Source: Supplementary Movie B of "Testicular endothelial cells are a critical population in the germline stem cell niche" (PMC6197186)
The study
The authors ask which cells and secreted factors support spermatogonial stem cells in mouse and human testis. One part concerns Down syndrome (trisomy 21): endothelial cells were made from human induced pluripotent stem (iPS) cells of control and trisomy 21 subjects and their behaviour compared.

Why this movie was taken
The text cites Movies A and B together, for assays of these iPS-derived endothelial cells (tube formation on Matrigel, proliferation, and migration in response to VEGF). It is most likely a Matrigel tube-formation time-lapse. The caption does not say which cells are shown; by order of mention A would be control and B Down syndrome, but this is unsure. Single panel, transmitted light, no fluorescent marker. The printed clock runs from 0 to 62,100 s (17.25 h); about 70 distinct frames suggests roughly 15 min per frame. A printed z value gives the focus position, which differs between first and last frames. Scale bar 75 µm.

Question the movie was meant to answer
How do these endothelial cells move and arrange themselves over about 17 h after plating?

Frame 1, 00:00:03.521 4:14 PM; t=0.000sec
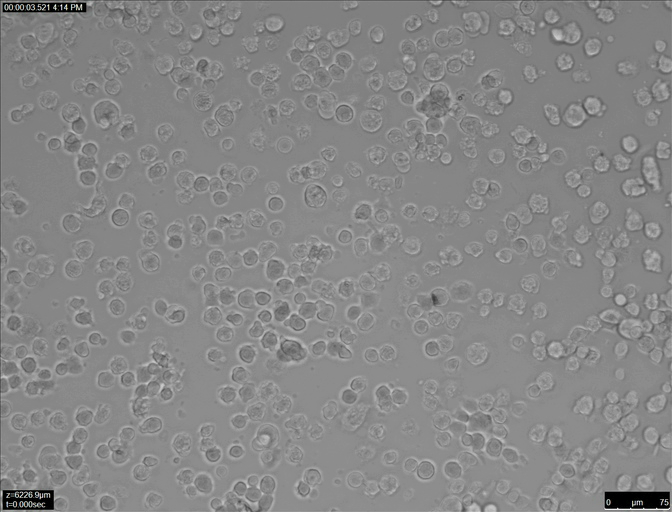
These are probably human iPS-derived endothelial cells freshly seeded on Matrigel, a laminin- and collagen IV-rich basement membrane gel; whether the donor is control or trisomy 21 is not certain. On such a gel, endothelial cells normally bind laminin through integrins, extend actin-driven protrusions and pull on the matrix with actomyosin. Tension carried through the soft gel, together with VEGF signalling and VE-cadherin contacts, helps neighbours find each other and line up as cords around cell-free spaces, usually within hours and with little need for division. The assay asks how well this population carries out that programme over about 17 h.

At the start the cells have not begun it. Nearly all are still rounded, roughly 15 to 25 µm across, as expected after enzymatic detachment has stripped their adhesions and left cortical tension to set their shape. They lie scattered singly or in short chains and small clumps, which probably reflect chance settling or incomplete dissociation rather than patterning. Many have smooth outlines, while others are ruffled or knobbly, which could mean blebbing, first attempts at spreading, or damage from handling. One cell has a curved, drawn-out extension, possibly early spreading. No cords or enclosed spaces exist yet, so this is the baseline for any later network.

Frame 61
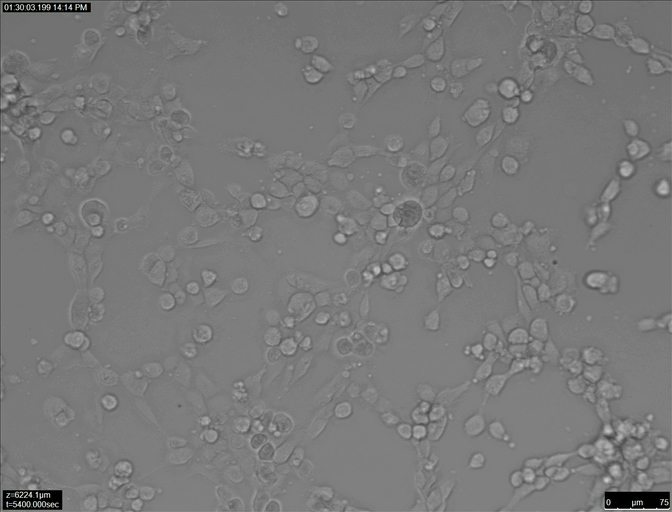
The cells have adhered, spread and begun joining into a network. For the first half hour most stay rounded, although small groups are already tightening. By about 45 minutes some flatten and send out protrusions, and from 60 to 90 minutes many become spindle-shaped, lining up end to end as chains that bridge neighbouring clumps and border cell-free spaces. Integrin engagement with laminin probably lets actin protrusion overcome cortical rounding, while actomyosin pulling on the soft gel guides cells toward one another; cell-cell junctions would then stabilise contacts. Such rapid gathering points to movement and traction rather than division.

The network is immature: its cords are broken, uneven in width and mixed with compact clumps. Many cells remain round, perhaps slow to attach, perched on others or dying. Distant landmarks, including a large dark clump and a big ring-like cell, shift together by over 100 µm, so that shared displacement is stage drift or bulk gel movement, not individual migration.

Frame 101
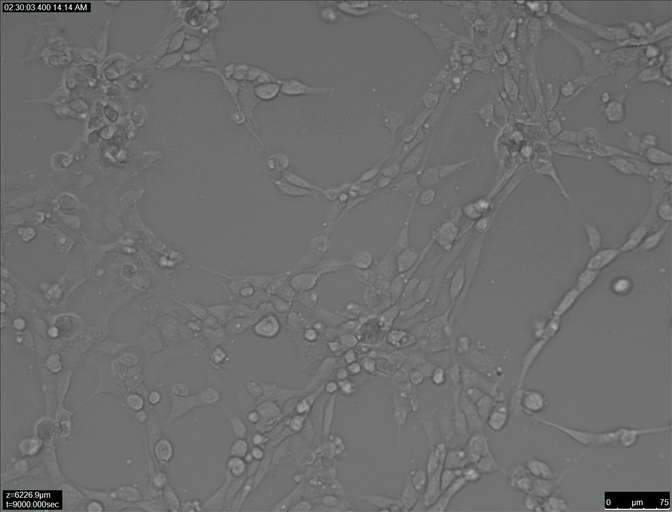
The cells are turning loose contacts into tensioned cords. Many of those that were round or plump at 90 minutes are now slender spindles aligned side by side or end to end, and gaps between them are becoming better-defined cell-free spaces. Near the upper right, elongated cells radiate from a compact clump, suggesting a node where pulling forces converge; actomyosin tension through matrix and junctions would explain this alignment.

Joining is also active. The single-file chain on the right lengthens toward the main cell mass, tapering to a fine tip that nearly reaches it by 150 minutes. A lone spindle cell sends a long process toward the same junction, consistent with cells sensing strain in the gel or a VEGF gradient, though neither is measured. Contact is close, but a firm junction cannot be confirmed.

Remodelling is uneven: clumps at upper left stay rounded, and broad sheets persist near the centre. The steady shared drift continues. I see no clear division, so movement and shape change account for the progress.

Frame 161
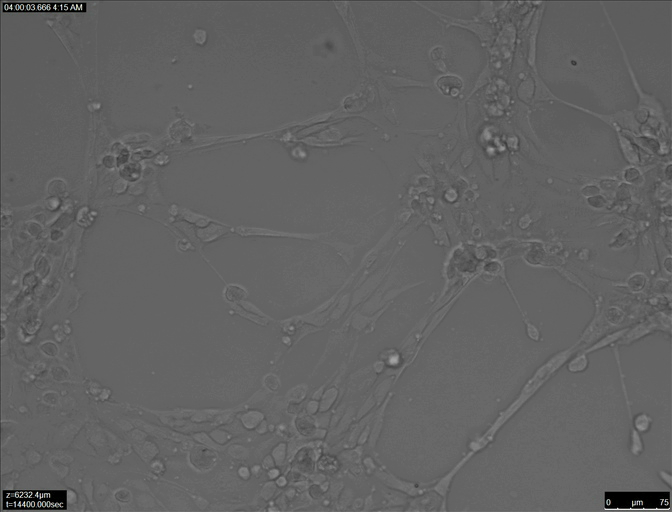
The network is now being refined by tension: some links thicken while others fail. The single-file chain becomes a smooth, straight cord in which individual bodies are harder to distinguish, anchored at a branched junction. Its cells have probably pressed together along their contacts under actomyosin tension.

A single spindle cell strung between the compact node and this chain, not the one that reached the junction, shows a link failing. Its tail still touches the chain at 3 hours but has let go by 3.25 hours. It then hangs as a compact bulb on the node's taut thread, and thread and bulb shorten together by only about a tenth by 4 hours. Its hold on the node therefore seems stronger than its grip on the chain, with little further reeling in. Another cell probes successfully: beside the large central space, a spindle drives its process across the gap, ending in a faint fan-like tip near the central cord.

Cells above the node flatten into a thin sheet, while others gather into rounded aggregates, so remodelling remains uneven. Shifting focus also softens the spread cells, and no division is evident.

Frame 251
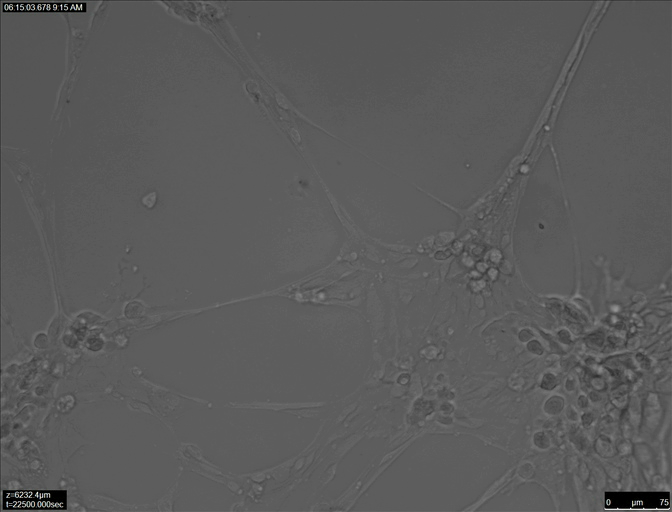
The network is coarsening: cells pull into fewer, straighter cords and larger nodes. Above the central sheet, the broad cell-covered strip narrows into a long multicellular cord by about 5.5 hours, while its rounded cells gather where cord meets sheet. Actomyosin tension along aligned cells probably drives this. To the right, cells crowd into a thick, ridged aggregate, suggesting traction is converging there, although drift also brings more of it into view.

The bulb-shaped cell revises my last note: its failed link was not final. Between 4.75 and 5 hours it becomes a broader spindle reaching toward the thick cord, then flattens near the sheet edge as the gap narrows. It was probably regaining adhesion, though a junction is unproven.

The spindle in the central space now forms a thin, straight bridge, with its rear connection faint, perhaps partly from focus. I see no clear division; rearrangement still accounts for these changes.

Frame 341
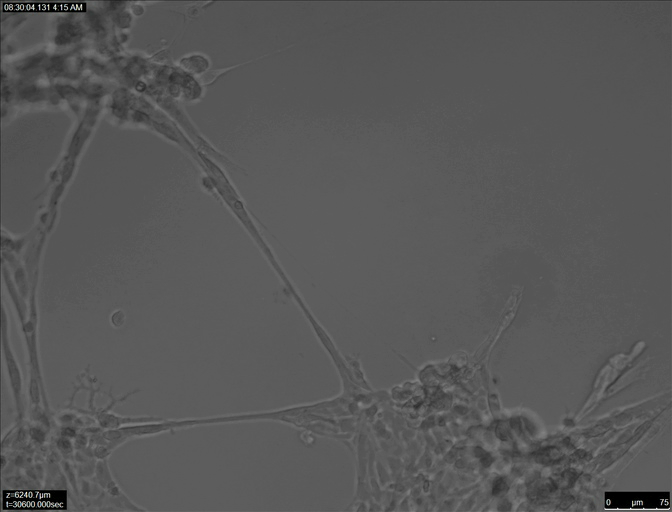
The network is losing links as well as tightening them. The long cord whose formation I described last time, running up from the node of rounded cells, thins through 7.25 hours, and by 7.5 hours its tip hangs free in view. The tip's distance from the node then roughly halves, from about 250 to 125 µm, by 8.5 hours, leaving a short stalk. Tension probably exceeded the strength of cell-cell or cell-matrix contacts somewhere along the cord; withdrawal over an hour suggests active actomyosin contraction after any quick recoil. A fine thread between this cord and the thick aggregate fails more gradually: still whole at 6.75 hours, it is interrupted at 7, with a bead at the end of its upper part, and is lost by about 7.5.

Meanwhile, the sheet between node and aggregate contracts, bringing them almost together, so cells are concentrating into one mass. On the opposite side, loose strands consolidate into a straight, multicellular cord, although refocusing after 7.25 hours sharpens it. The horizontal bridge holds. A cell at its far node carries a beaded, tree-like process reaching about 60 µm into the gel, probably fine probing branches. A blunt, cell-filled, double-stalked process beside the aggregate is probably another retracting link: its strand ran out of view at 7.25 hours and ends bluntly by 8.25.

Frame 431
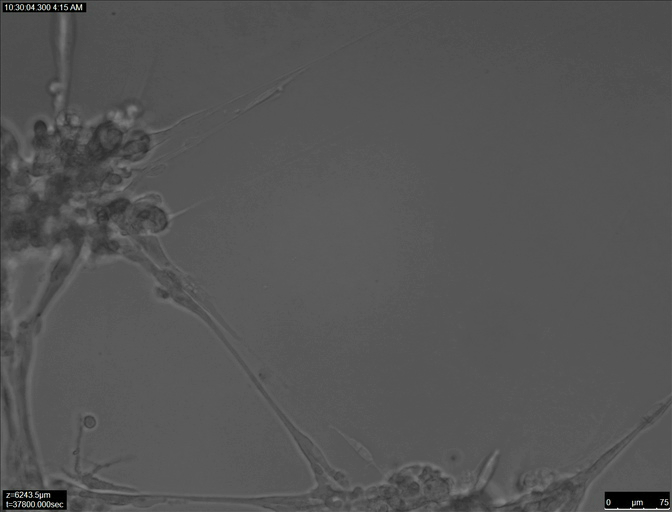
The network is contracting: its cords shorten and pull the nodes together. As everything drifts, the upper aggregate travels farther than the lower nodes, so the space between them becomes shallower. The left cord loses about a fifth of its length, the diagonal about a tenth, mostly at its thick end beside the aggregate, and the horizontal bridge only about a twentieth. Slow shortening concentrated at the aggregate fits actomyosin drawing cells into it, though gel deformation may contribute.

The remaining stalk of the broken long cord withdraws to a stub, yet a faint filament marks the cord's old path to about 10 hours, so a membrane tether or strained matrix strand probably outlasts the cells. The blunt, double-stalked process rounds into a cluster at the lower aggregate's surface, supporting a retracting link, while fanned strands merge into one tapered cord. A pointed process on the upper aggregate also shortens, from about 80 to 30 µm. By 9.25 hours a spindle projects from the node of rounded cells and persists; it lies along a fading thread to the diagonal cord, so it is probably following an old link rather than exploring open gel.

In the upper aggregate, cells bulge as rounded lobes, probably because mutual cohesion outweighs matrix spreading; death is not excluded. A converging pair of long, fine processes runs from it beyond the field. No division is evident.

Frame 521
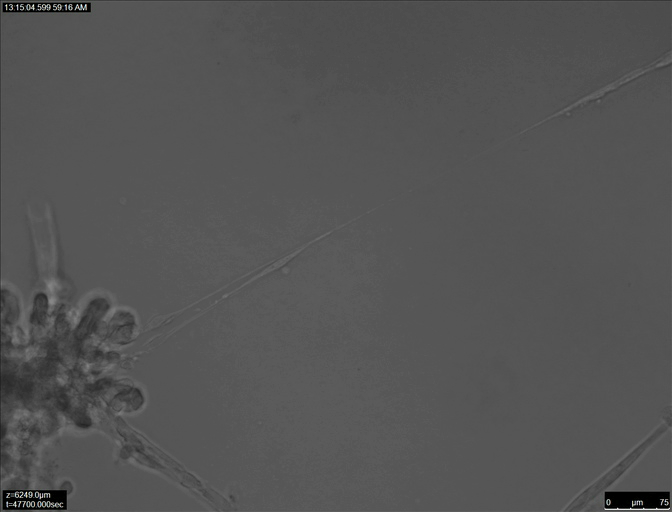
Traction is sorting the links of the upper aggregate: some are lost while one is straightened. The upright process above it ends blindly in view by 11.5 hours and then shortens to about 100 µm, little more than half its earlier length, by 13.25 hours, probably as actomyosin reels in cells after a lost attachment; tilting out of focus could contribute. A fine process from the lower lobe, already short, disappears by 11.75 hours, though a small refocus at 11.5 hours may have hidden its last remnant.

The remaining two processes draw into a narrow, nearly parallel pair. As drift exposes more of the field, a very fine thread can be followed from this pair to a thicker distant strand, faintly at 12.25 hours and along the whole gap by 13.25. The thread alone spans roughly 270 µm, so this is a long bridge, perhaps thinned by tension; whether the thread is cell membrane or strained matrix cannot be told.

The aggregate's margin smooths into finger-like lobes as loose rounded cells vanish from its edge, consistent with compaction. A bulge on the diagonal cord moves roughly 30 µm closer to the aggregate, so cells are probably still being drawn inward. No division is evident.

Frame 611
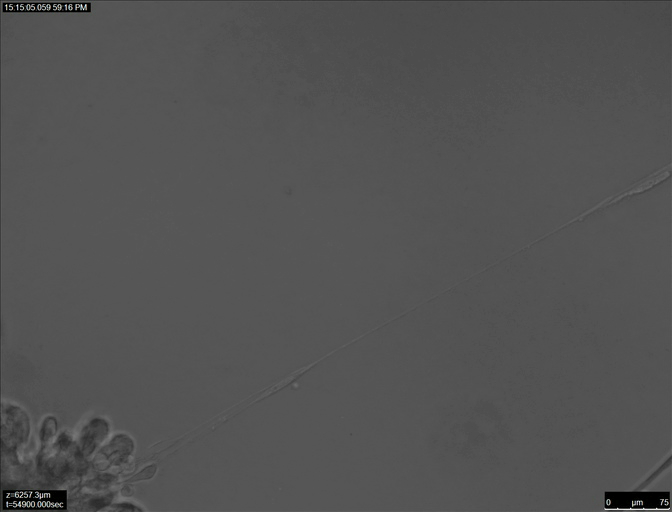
The aggregate finishes reeling in its failed link while its long bridge holds. The upright process, still about 100 µm long at 13.25 hours, shortens steadily, is a stub by 14.75 hours and is gone by 15.25 hours. It was always out of focus, so the last trace could be blur, but steady loss over 1.5 hours fits actomyosin contraction drawing its cells into the mass.

The bridge remains one straight thread to the distant strand, clearer partly because focus improves. Its two roots lie closer together, probably zippering along their contacts. Pull and resistance along it seem nearly balanced, because its form persists without obvious shortening. Yet the motion is not all drift of the view: lobes and bridge base together move about 60 µm farther than a cell-free speck in the same field. The network, or the gel surface carrying it, is therefore probably being displaced as a unit, perhaps by contraction beyond the field, though the speck may lie at another depth.

The lobes persist without re-spreading, suggesting stable cell-cell cohesion. Beside the bridge's base, a teardrop-shaped cell projects by 15 hours, before the next focus step, and is more prominent at 15.25, so it is probably probing outward. Drift carries the diagonal cord out of view; no division is evident.

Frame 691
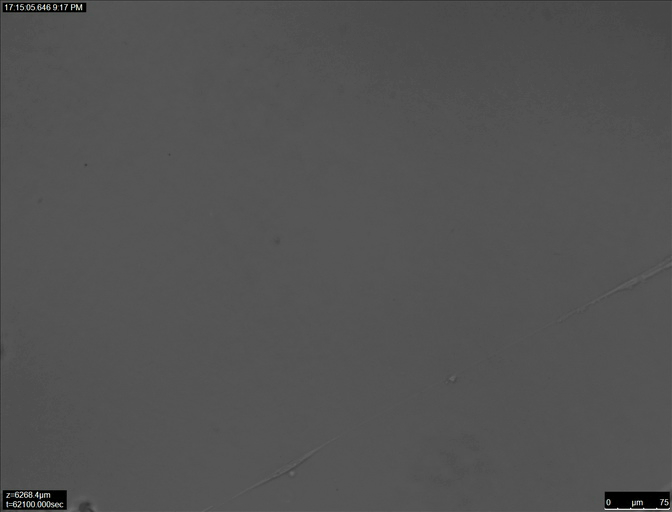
The bridge stays under near-balanced tension to the end. Over two hours the aggregate's edge, the bridge's cellular base and the distant strand shift together with little change in angle, so the aggregate is no longer visibly reeling in cells along this line. Cell-cell adhesion and matrix anchorage probably now resist actomyosin pull. The bridge's base nevertheless travels about 45 µm farther than a cell-free speck, probably because the network or gel surface slides as a unit under tension from beyond the field.

The thread fades abruptly with a focus change after 16.5 hours, but by 17.25 hours it can be followed faintly across the whole span, and neither cellular end recoils, so it has not visibly ruptured. A small bead appears on it between 16.25 and 16.5 hours, at unchanged focus. Over the next 45 minutes it moves about 25 µm along the thread, away from a bright spot at the aggregate-side base. It could be a travelling membrane swelling, cell material or debris sliding on a fibre; local stretching may contribute.

The aggregate's lobes stay rounded, without re-spreading, until drift carries most of them away, so the near-empty last view does not show network loss. Overall, cells assembled quickly, then coarsened into contracted masses joined by few links, with no division evident; without confirmed genotype or replicates, this cannot be attributed to trisomy 21.

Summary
These probably iPS-derived endothelial cells, apparently on Matrigel, build a network by adhering, spreading and pulling on one another, then partly dismantle it, probably by the same contractility. At 0 h they are rounded and scattered. By 1.5 h many have become spindles joined in chains, and by 2.5 h cords and nodes enclose cell-free spaces. In other endothelial cultures, networks form on Matrigel as cells pull matrix inward, and on a synthetic fibrous matrix blocking myosin II prevents them [PMC6327038]; no force or molecule was measured here.

From 4 to 6.25 h, cells gather into fewer, straighter cords and larger aggregates. Between 7 and 8.5 h some links fail and withdraw, while nodes crowd together. Cords keep shortening to 10.5 h, and an upright process is lost from the upper aggregate between 11.5 and 15.25 h. One long bridge then holds to 17.25 h. Umbilical vein endothelial cells on Matrigel follow a comparable course: formation to 4 h, stability to 8 h, then degradation and detachment, with minimal proliferation [PMC3013101]. I saw no clear division, so movement, shape change and contraction probably account for most of the reorganisation.

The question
The movie answers this partly. The cells move from scattered bodies (0 h) to a branched network (2.5 h), then to compact nodes joined by straight cords (8.5 h). A lobed aggregate with few links remains in view at 13.25 h, so early assembly gives way to coarsening. Drift changes the region being watched, and focus shifts, so late emptiness is not evidence of collapse, and neither individual speeds nor final network density can be judged reliably. The movie does not test VEGF dependence, lumen formation or proliferation rate.

Movie A behaves differently: at 2.5 h most of its cells are still rounded and clumped, and they later consolidate into thick clusters with few thin cords. It has one field, a different magnification, and large bubbles at its edge, and which donor is in which movie is not stated. The contrast therefore cannot show an effect of trisomy 21 without confirmed identity and replicates.

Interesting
Failed links withdraw slowly: the long cord's free tip roughly halves its distance from the node between 7.5 and 8.5 h, and the upright process disappears over hours. A faint filament remains on the long cord's old path to about 10 h. This suggests active contraction after detachment, with a membrane tether or strained matrix left behind. I am moderately sure; cut cords by laser with and without blebbistatin, tracking gel beads.

A bridge outlasts its neighbours: at 13.25 h its thread spans roughly 270 µm between thicker cellular strands, and it is still traceable at 17.25 h. Late on, a bead moves about 25 µm along it in 45 minutes. It could be drawn-out cell processes or a strained matrix fibre that cells follow. I am confident the link exists, but unsure of its composition; label membrane, actin and laminin, then cut it and measure recoil.

The upper aggregate forms rounded, finger-like lobes that persist without re-spreading. Strong cohesion, weakened matrix adhesion, local gel depletion or cell death could explain them. I am sure of the shape, not the cause; image in 3D with VE-cadherin, active integrin β1, laminin and cleaved caspase-3, and perturb VE-cadherin or integrin adhesion.

